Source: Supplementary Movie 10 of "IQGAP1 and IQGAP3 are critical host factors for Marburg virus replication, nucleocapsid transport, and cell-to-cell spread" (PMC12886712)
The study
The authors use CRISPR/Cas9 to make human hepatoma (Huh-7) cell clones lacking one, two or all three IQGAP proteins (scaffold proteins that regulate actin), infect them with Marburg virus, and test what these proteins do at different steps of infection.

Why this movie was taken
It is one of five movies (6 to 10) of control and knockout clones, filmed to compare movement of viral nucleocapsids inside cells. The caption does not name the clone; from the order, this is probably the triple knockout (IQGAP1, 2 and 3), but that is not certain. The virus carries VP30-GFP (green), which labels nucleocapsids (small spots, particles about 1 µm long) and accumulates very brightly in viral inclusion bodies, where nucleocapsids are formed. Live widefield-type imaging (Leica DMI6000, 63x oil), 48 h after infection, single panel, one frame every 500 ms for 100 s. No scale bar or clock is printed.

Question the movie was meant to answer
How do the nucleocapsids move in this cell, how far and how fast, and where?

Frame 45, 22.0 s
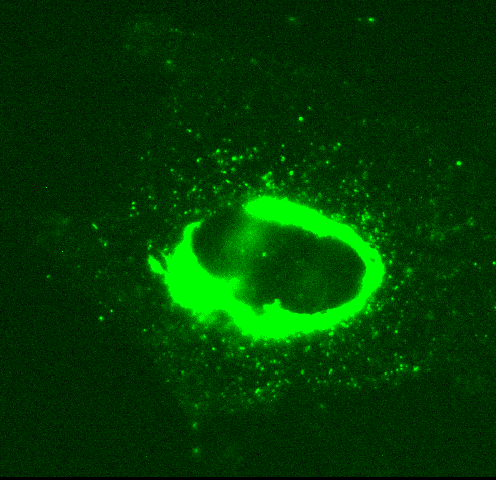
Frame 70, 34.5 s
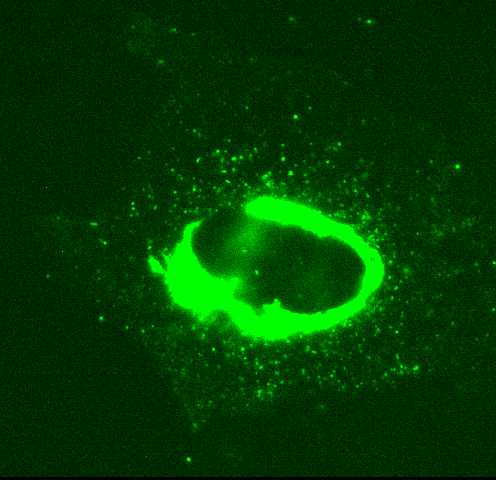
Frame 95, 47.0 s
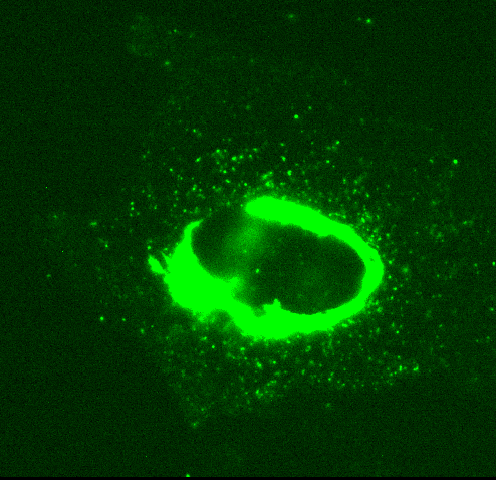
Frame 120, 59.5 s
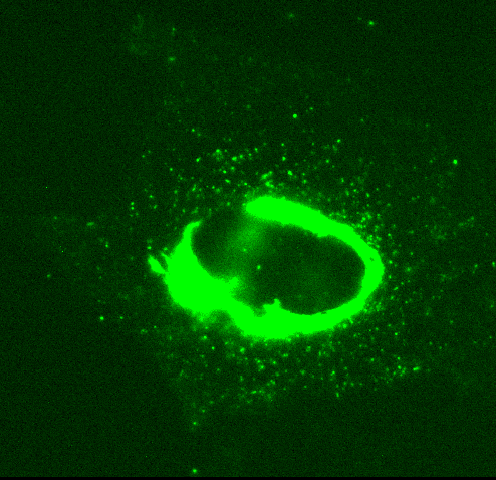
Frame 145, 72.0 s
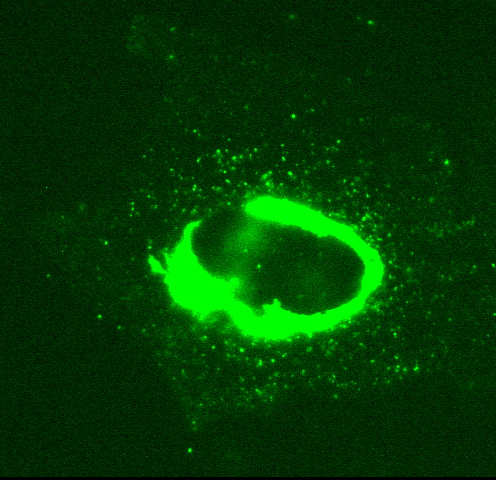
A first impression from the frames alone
One particle appears to leave the inclusion, make a nearly closed loop and return to the rim. Seen: a spot separates from the rim at about 22-24 s, dims, runs as a short rod, curves around a stationary bright neighbour on a path about two rod lengths across, and merges with the rim signal at about 71-72 s. Known: nucleocapsids are expected to leave inclusions and travel to budding sites, and objects pushed by actin tails can move in curves or circles. Inference: this nucleocapsid has propulsion but no lasting outward guidance, and inclusion exit may be reversible. Alternatives are passage above or below the rim, a path around an unlabelled round organelle such as a lipid droplet, or an identity swap during the dim stretch.

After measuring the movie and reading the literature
Virus particle loops beside its assembly body
One Marburg virus core glides along the edge of the cell's viral assembly zone, makes a 2 µm loop, comes back to the edge and moves on; similar loops were seen in three of four other movies, and going back into the assembly zone is not shown.

What cannot be tested comes first: these movies have no actin label, depth or drug treatment, and show one cell per clone. Cause, fusion with the inclusion and any effect of IQGAP loss stay open.

The first reader noticed a particle that seems to leave the viral inclusion, loop and go home. Full-rate tracking shows that the loop is real, in this one particle. A spot on the lower flank of the belt was detected in every frame from 31 to 165. It slides along the belt edge, heads out 4 µm, turns about 300° in one direction around a loop 1.9 µm wide, crosses its own path to within a third of a pixel, and returns to the edge at about 0.24 µm/s. Drift, splices and noise do not explain it.

Three parts of the description change. The particle was already moving along the edge before its supposed exit, so release was not filmed. The bright neighbour lies just outside the loop and is touched twice, not circled. And the return is not an ending: after about three seconds in the rim glare, a similarly bright spot comes out a micrometre further along. The belt is saturated, so touching, overlying and joining it cannot be told apart. "Reversible exit" is not supported.

Is this special to the cell? The loop is not: one comparable loop each was clear by eye in 3 of 4 other movies, including the presumed control, though those turn less fully and Movie 8 has none. The return to the rim is rarer: 1 of 5 rim-touching tracks here, 0 of 32 in the presumed control and 2 weak cases of 38 in the rest. These counts allow no comparison of clones.

Could an organelle have bent the path? No other spot was detected inside the loop in 200 frames, against medians of 80-95 at matched positions. But diffuse fluorescence is not clearly lower there, and 3 of 3 informative loops elsewhere are not empty. This remains a possibility.

Fig. 4A of the source paper shows this very cell as the triple knockout, with a small ring-shaped track where the loop lies. The text read does not mention it, but reports reduced displacement in most knockouts. The nearest paper opened scores the straightness of Ebola nucleocapsid-like tracks and its dependence on actin regulators; baculovirus modelling says that straight pushing tends to be unstable. What is left as new is one event: a wandering, probably actin-driven particle that circled beside the belt and met its edge again.

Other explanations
Rivals 1 and 3 are compatible with the best explanation, so the percentages do not sum to 100.

1. Path bent around an unlabelled round organelle (about 25%). For: 0 other spot detections inside the loop, against a median of 94.5 at 66 matched positions (1.5% as low), or 80 at 81 nearby positions (4.9%). Against: those positions overlap; diffuse GFP inside is not clearly low (9th percentile in a check, 37th); 3 of 3 informative loops in other movies have ordinary spot counts inside (a fourth was too small to tell). No lipid dye or transmitted light.

2. True re-entry into the inclusion (about 10%). For: the spot fades at the rim for about 3 s. Against: a similar spot comes out 1 µm along the edge, and the belt is saturated (about 4% of pixels in the frame at 254 or above), so fading there says nothing about joining it.

3. Passage above or below the belt edge (about 35%, for the rim contact only). For: widefield projection, and a bright spot crosses the nuclear area inside the belt. Not testable without z.

4. Identity swap joining two or three particles (about 15-20% for the whole path with the re-emergence, about 5% for the loop itself). Against: no gaps and a continuous full-rate montage. For: crowding at frames 57-66, neighbour contact at 125-136, rim glare at 146-152.

5. IQGAP loss causes looping (about 5%). Against: 1 clear loop in the presumed control. Frequencies per clone were not measured, so a change in rate is untested.

6. Noise, drift or splice (under 2%): a check.

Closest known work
NEAREST: PMC7407605 (opened, keyword passages). Ebola nucleocapsid-like structures: straightness (distance/length), with a cartoon of trajectory shapes, falls after Arp3, Wave1 or Rac1 knockdown. Same: non-straight actin-dependent movement is a recognised, scored class. Left as new: one Marburg nucleocapsid that closes a loop and touches the inclusion edge again.

PMC12886712 (opened; source). Same cell and, very probably, this track in Fig. 4A; reduced displacement in most KO clones. Differs: no loop or rim return described.

PMC6923871 (opened, passages). MARV nucleocapsid-like structures at 167 ± 96 nm/s, nucleocapsids in infected cells 334-379 nm/s; long-distance transport stopped by cytochalasin D; direction of movement varies, cause said to be unclear. No loops in the passages read.

PMC4199773 (opened, passages). Directed MARV transport of 16.2 µm from cell centre to margins; a Tsg101-binding mutant has impaired egress from inclusions and shorter tracks. No return to inclusions in the passages read.

PMC12428937 (opened, passages). Nucleocapsids circulate toward and around the plasma membrane and move both ways between cells; not at inclusions.

PMC12607913 (opened, passages). Transport-competent structures; no loops or returns in the passages read.

PMC3891563 (opened, passages). Baculovirus actin comets: pushing along a straight path tends to be unstable, and courses undulate. A mechanism for curving, in another virus.

Absence claims rest on keyword passages, not whole papers; none of their movies were watched.

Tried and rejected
Backward tracking to frame 1 with a simple peak follower stuck on a static bump at the belt edge and was not used before frame 31. The automatic loop counter returned 3, 26, 17, 3 and 12 hits in Movies 10, 6, 7, 8 and 9 (61 in all). I looked at 13 of these: 4 were clear loops (this one plus 1 each in Movies 6, 7, 9); the rest were crowded, nearly invisible or local hovering. So the counts are not rates, and clones were not compared. Rim-out-rim tracks number 3 of 75 over five movies, too few for statistics, and the Movie 7 pair is faint or mixed with hovering at the edge. The belt thresholds differed between movies (140 and 200). The empty loop interior looked like proof of an obstacle in a check, but weakened with nearby controls and did not recur in the other loops. The pixel size of the other movies was not calibrated; their loops are given in pixels.

